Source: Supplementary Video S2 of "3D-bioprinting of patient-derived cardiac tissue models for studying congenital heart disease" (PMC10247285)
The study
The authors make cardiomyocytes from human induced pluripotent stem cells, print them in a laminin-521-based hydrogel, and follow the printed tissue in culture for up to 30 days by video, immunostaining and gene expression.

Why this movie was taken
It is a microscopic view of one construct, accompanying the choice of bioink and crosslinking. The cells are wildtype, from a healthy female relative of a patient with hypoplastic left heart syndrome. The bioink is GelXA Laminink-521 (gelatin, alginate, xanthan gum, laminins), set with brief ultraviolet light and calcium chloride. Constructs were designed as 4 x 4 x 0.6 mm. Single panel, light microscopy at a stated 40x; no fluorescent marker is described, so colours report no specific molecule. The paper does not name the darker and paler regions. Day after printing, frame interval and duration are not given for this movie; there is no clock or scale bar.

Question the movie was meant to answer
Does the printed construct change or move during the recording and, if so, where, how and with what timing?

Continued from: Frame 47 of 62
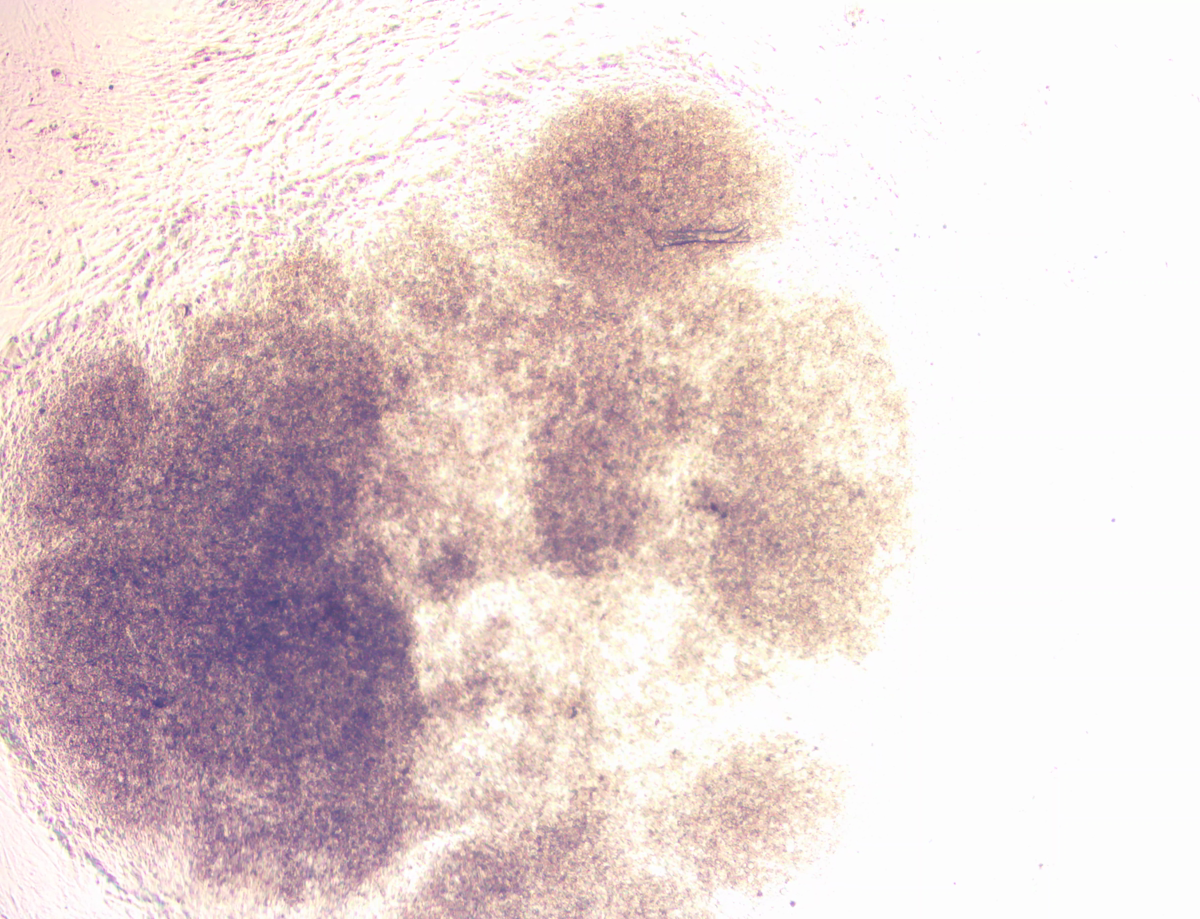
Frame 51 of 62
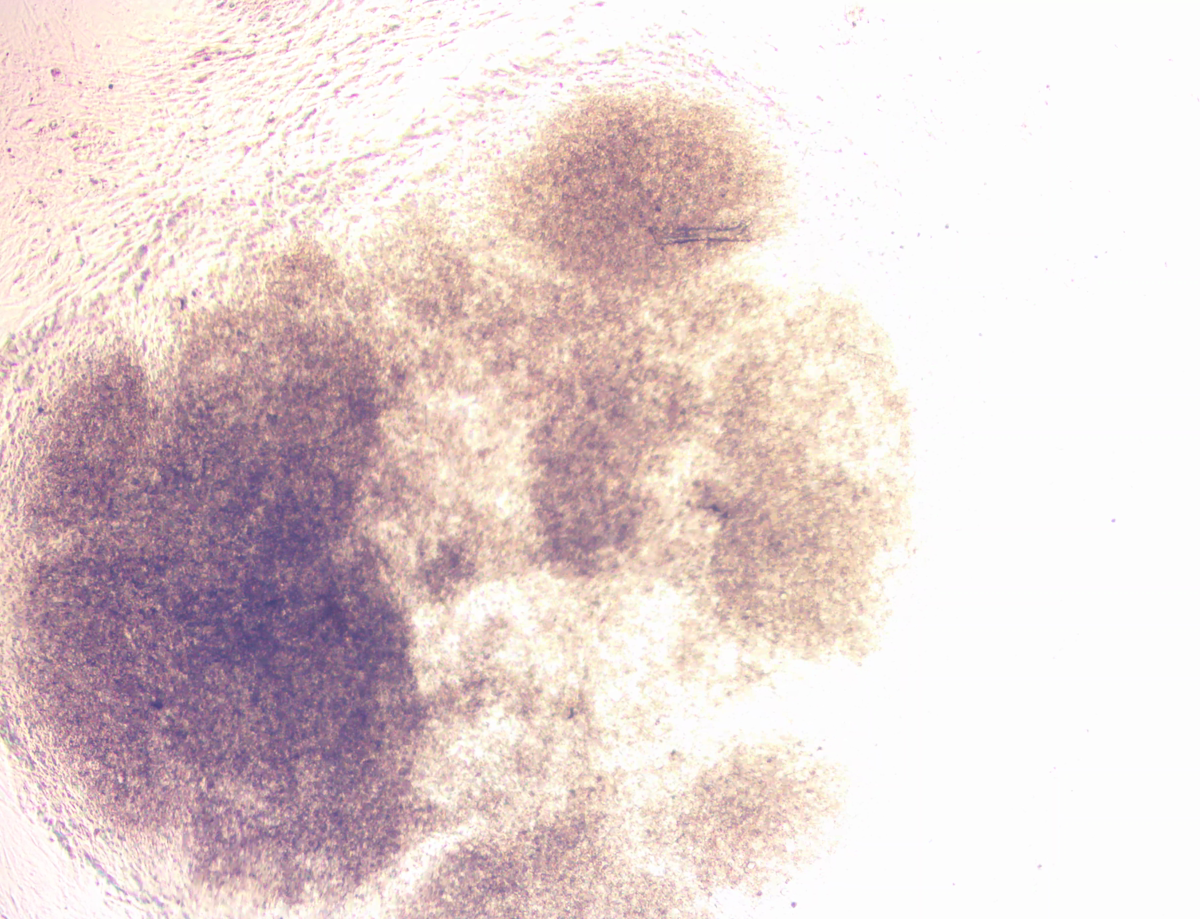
The muscle reached full contraction, stayed there for about two frames and is now more than halfway through its fourth release. The flank layer and shoulder slipped outward first, one frame ago, while the free edge was still fully drawn in. Now the grain smears across the dense shoulder, central column and free-edge lobe. The fibre in the round lobe has shifted outward and straightened, and the free-edge clump is about halfway out, while outside specks stay put. Falling calcium probably lets crossbridges detach.

The lower dense lobe, last to shorten in this beat, has already returned most of the way, as far as the flank layer or farther; the small lower lobe has barely begun. So the lower dense lobe lags at contraction but not at release. Fixed stiffness or anchorage would tend to delay both, so a shorter active phase there, after later activation, is one possible reading.

Release starts four frames after onset, and its midpoint comes about 15 frames after the last. The rhythm is nearly regular, as spontaneous pacemaking would allow.

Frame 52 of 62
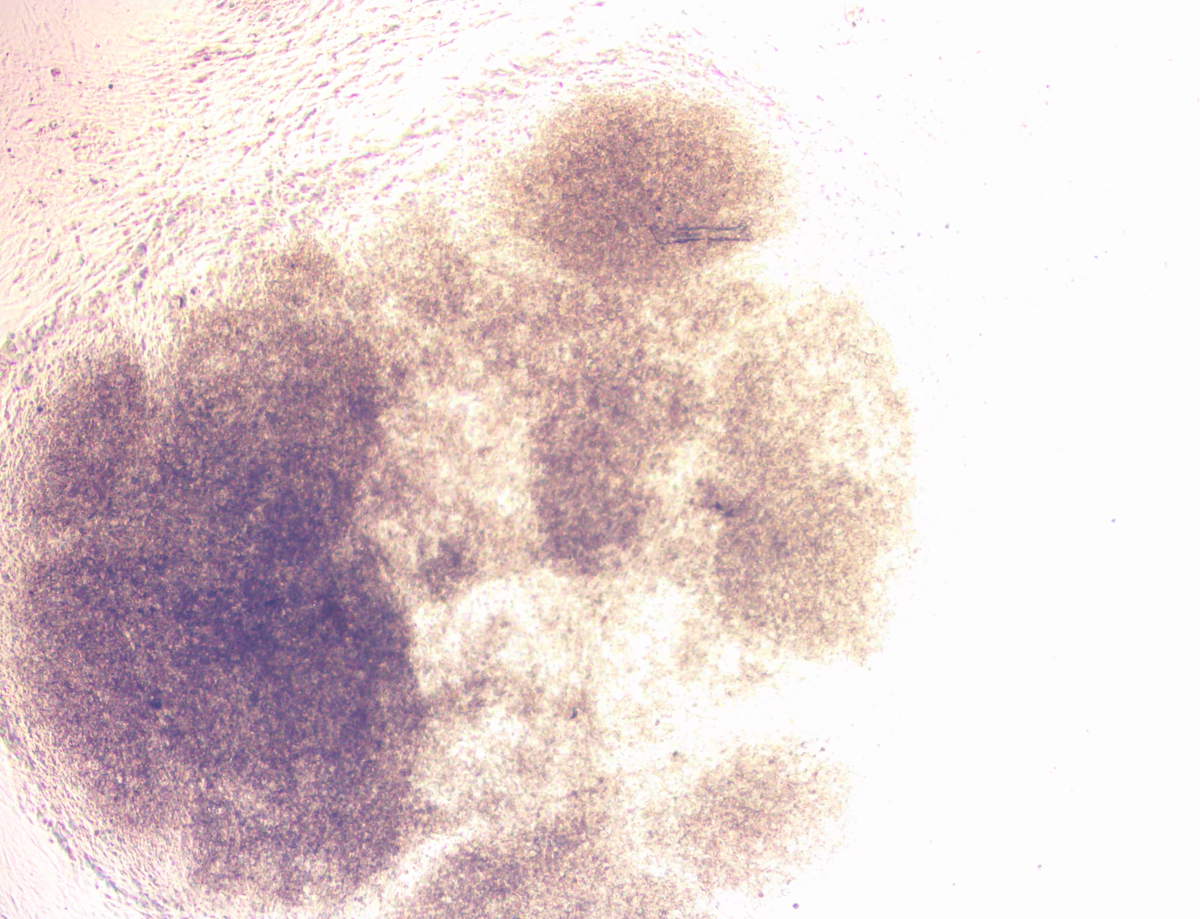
The muscle has nearly finished its fourth release and is settling into rest, probably as calcium falls and few crossbridges remain attached. The grain that smeared through the central column and free-edge lobe one frame ago is crisp again. The free-edge clump and the small lower lobe have made a large outward step, the fibre in the round lobe a smaller one, and the lower dense lobe is already home, while distant specks stay put. About a tenth of the travel remains, as at the same point of earlier beats.

The flank, dense lobe and round lobe are ahead of the free-edge lobe for the fourth time, and the small lower lobe is last. That order looks like a fixed property of this construct. Later relaxation at the free edge or a softer mechanical path there could cause it. Camera readout could not, because the small lower lobe and the lower dense lobe share image lines yet differ by almost a frame.

The last two onsets each came about ten frames after the fast phase of release, so the next contraction would be expected around frame 61 or 62, at the very end of the recording.

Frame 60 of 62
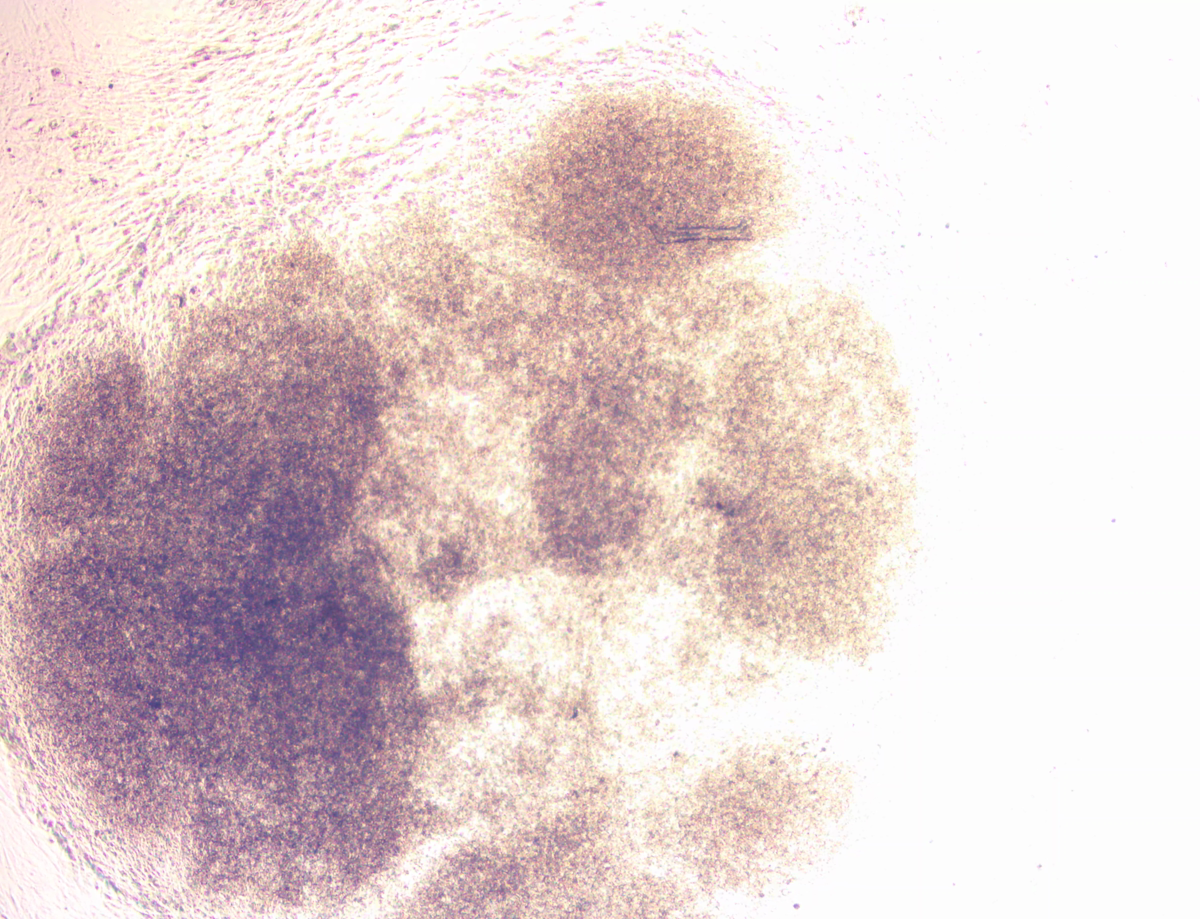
The heart muscle has stayed at rest since its fourth release, probably in diastole with calcium low and few crossbridges attached. In the first frames of this rest every side still crept outward through the last few percent of its travel, fading until nothing moved; since then the fibre in the round lobe, the free-edge clump, the central column and the dense lobe's inner border keep their places with crisp grain.

The same slow tail has followed each release, so it belongs to how this tissue relaxes, through slow calcium removal, viscous gel or both. There is no extra twitch, so no part of the visible tissue is beating independently on a visible scale. Small or poorly coupled groups could still contract without moving the gel.

This rest has lasted about eight frames, close to the longest earlier ones, so the lack of a contraction is not yet a missed beat. The last two onsets were 16 frames apart, which puts the next near frame 62. Probably pacemaker cells are drifting toward threshold, which these images cannot show. Without a known frame interval, the rhythm cannot be converted to beats per minute.

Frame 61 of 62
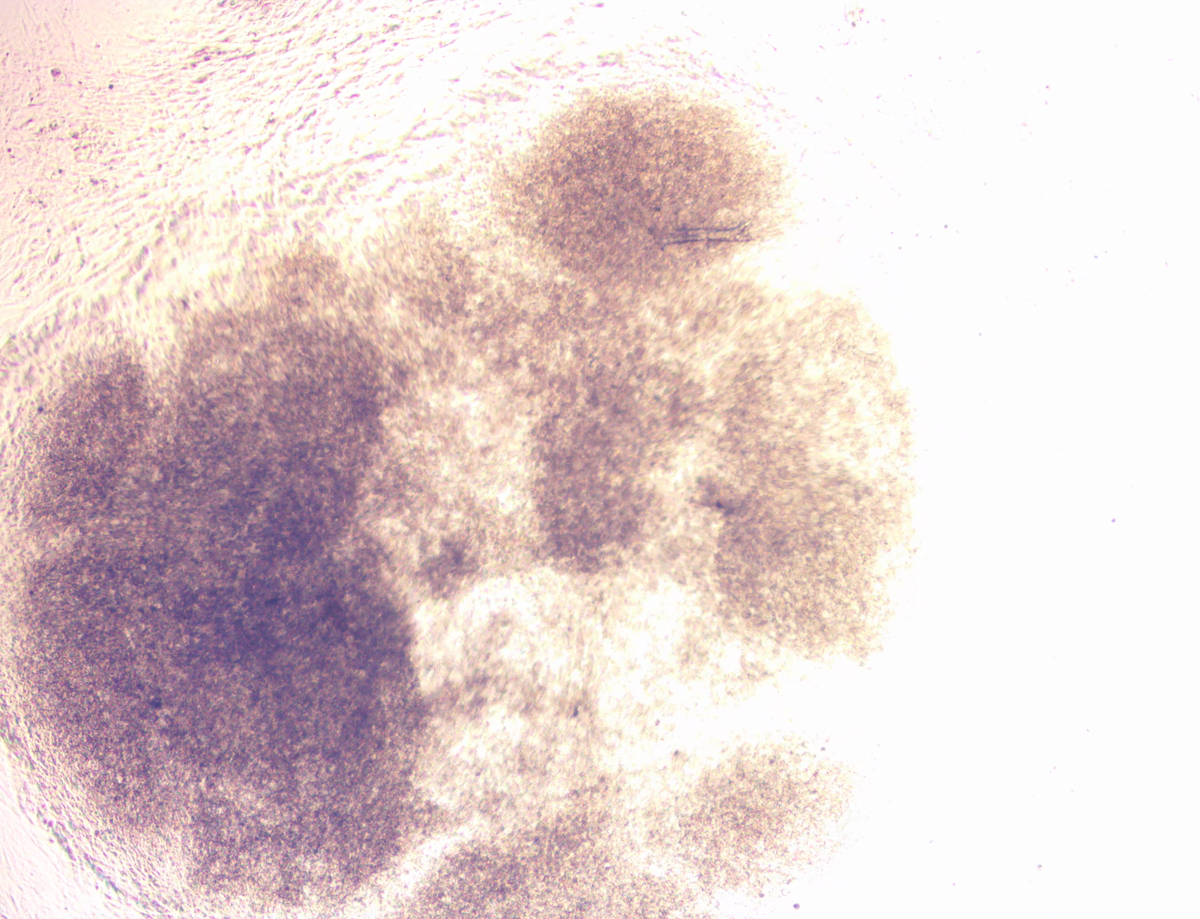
The muscle has started another contraction, ending its diastolic rest within the window the earlier beats predicted. The dense lobe's shoulder and flank layer, the pale tissue beside them and the free-edge lobe smear abruptly. The flank layer and round lobe have covered about two fifths of their inward travel, and the fibre in the round lobe moves inward, while outside specks stay put. The free-edge clump has barely moved, so the stroke is probably caught early, as calcium release engages crossbridges.

The lower dense lobe and small lower lobe stay crisper again. But the pale tissue beneath the centre already moves inward, as at the onset two beats ago and unlike the last one, when it was carried the other way. Early and late joining of this lower tissue has thus alternated over the four onsets seen. That could reflect alternating activation, for example from slow recovery of conduction or calcium stores, but four beats may alternate by chance.

This onset comes 15 frames after the last, following intervals of 16, and about ten frames after release. Such timing supports fairly steady pacing, probably spontaneous, although no pacing conditions are stated.

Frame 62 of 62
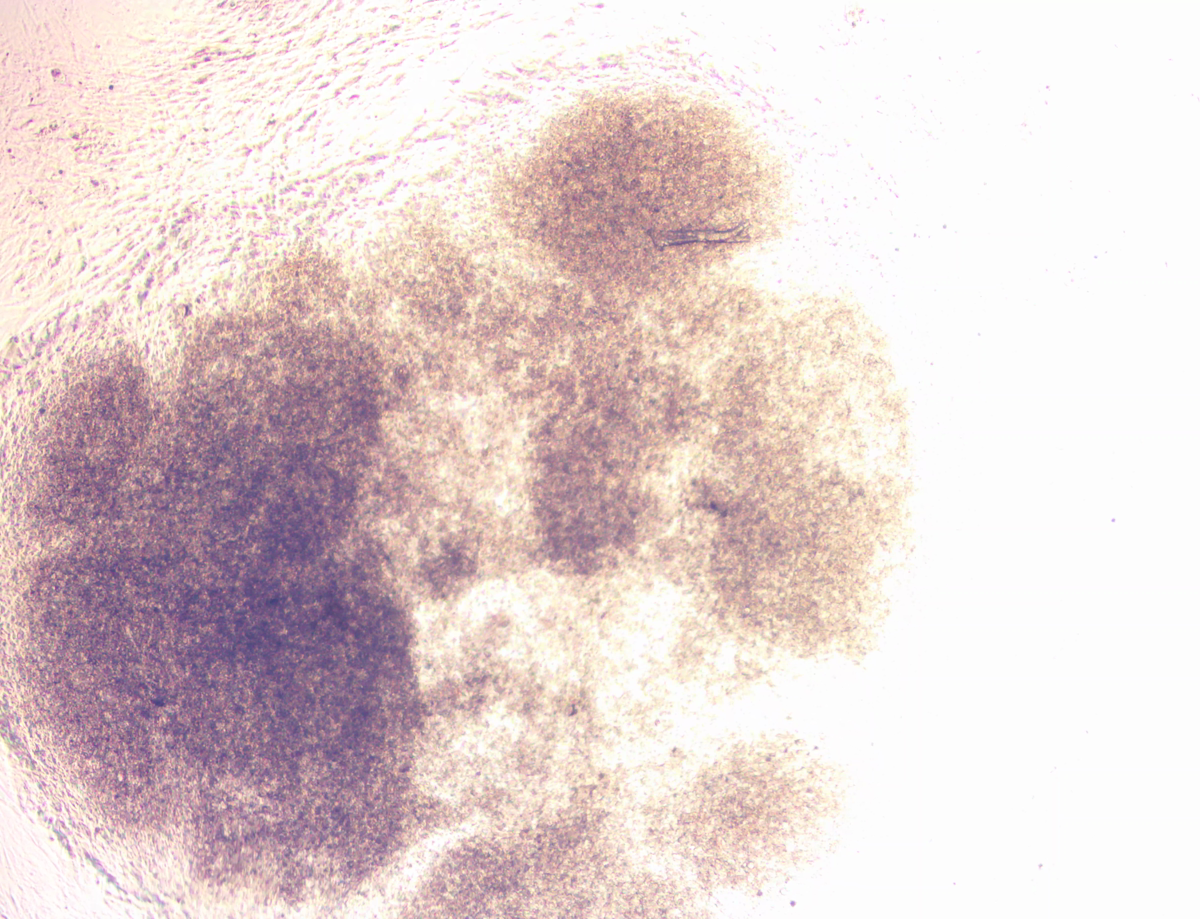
The heart muscle has completed most of its fourth clearly visible shortening, with calcium probably high and crossbridges engaged. The fibre in the round lobe has moved further inward and bent, the free-edge clump has shifted well toward the centre, and the small lower lobe's rim has drawn in, while distant specks hardly move. The central tissue is crisp again. The lower dense lobe has come in almost as far as the flank, with only mild streaking at its lower end, so it is much less late than in the previous beat. A fixed camera delay would not change like that.

Across the recording, the construct draws in from several sides toward the notch beside the dense lobe, stays near full shortening for about three frames, then recoils quickly and creeps home. Onsets recur every 15 to 16 frames, and the flank side leads both contraction and relaxation while the free edge follows. This supports coordinated beating of mechanically joined lobes, probably electrically coupled and spontaneously paced. The movie cannot locate the pacemaker, separate active from passively pulled tissue or give a rate, and it ends before this release.

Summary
Human iPSC-derived cardiomyocytes in the laminin-bearing gel shorten repeatedly and deform the lobed construct, which returns to the same shape after each beat. In such cells generally, calcium release engages crossbridges, and SERCA and sodium-calcium exchange then lower calcium so the muscle relaxes. This label-free movie shows only the mechanical result.

The recording opens near the end of a contraction (frames 1–2). Later inward strokes start at frames 14, 30, 46 and 61 and are mostly done in two frames. Releases start at 5, 19, 34 and 50 on the flank side, take about three frames, and end in a slow tail over roughly five more. Shortening stays near full for about three frames. About one frame in ten merely repeats the one before (4, 16 and 35 clearly; 26, 45 and 54 probably). Without repeats, the last three onset intervals agree closely, at about 14 pictures; the first cycle was about one or two pictures shorter. The rhythm is therefore nearly regular and probably spontaneous. Inward is read as contraction because several sides converge quickly, while the outward return is slower and ends in long rest; force was not measured.

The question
The construct clearly moves, though each displacement is small: about 1–3% of a part's distance from the centre of convergence. That centre is the notch and small dark clump beside the dense lobe, which shift least. The streaked flank layer moves most, then the free-edge lobe; the central column moves too. Distant specks hardly shift. The flank side leads both phases. The free-edge lobe lets go about half a frame after the flank, and the small lower lobe later still. The movie answers whether, where and how clearly, and timing only in frames, since no frame interval is given. It cannot separate active from passively pulled tissue, locate a pacemaker, or compare bioinks and crosslinking, because it shows one construct.

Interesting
1. Relaxation has a fast recoil and a slow tail carrying the last tenth of the travel. Sheets of iPSC-derived cardiomyocytes also show fast and slow relaxation, linked to SERCA and sodium-calcium exchange (PMC7511828); a viscoelastic gel could do the same. I am confident of the tail, not of its cause. Calcium imaging alongside motion tracking, with a SERCA inhibitor and a separate creep test of cell-free gel, would test it.

2. The lower dense lobe shortens more than half a frame late at frames 46–47, nearly as late at 14–15, but only about a quarter of a frame late at 30–31 and 61–62, yet always releases together with the flank. A fixed line-by-line camera delay cannot do this. Beat-to-beat alternation of conduction or calcium release could, or a shifting balance of pull. The difference is well supported; true alternation from four onsets is a guess. Voltage mapping over many beats at high speed would decide.

3. The streaked flank layer starts early and moves farthest. It may be stromal cells aligned by repeated pulling, contractile muscle or wrinkled gel. Attachment to the beating mass is fairly certain; identity is a guess. Staining for troponin T and vimentin, and laser-cutting its junction during beating, would show whether it shortens by itself.

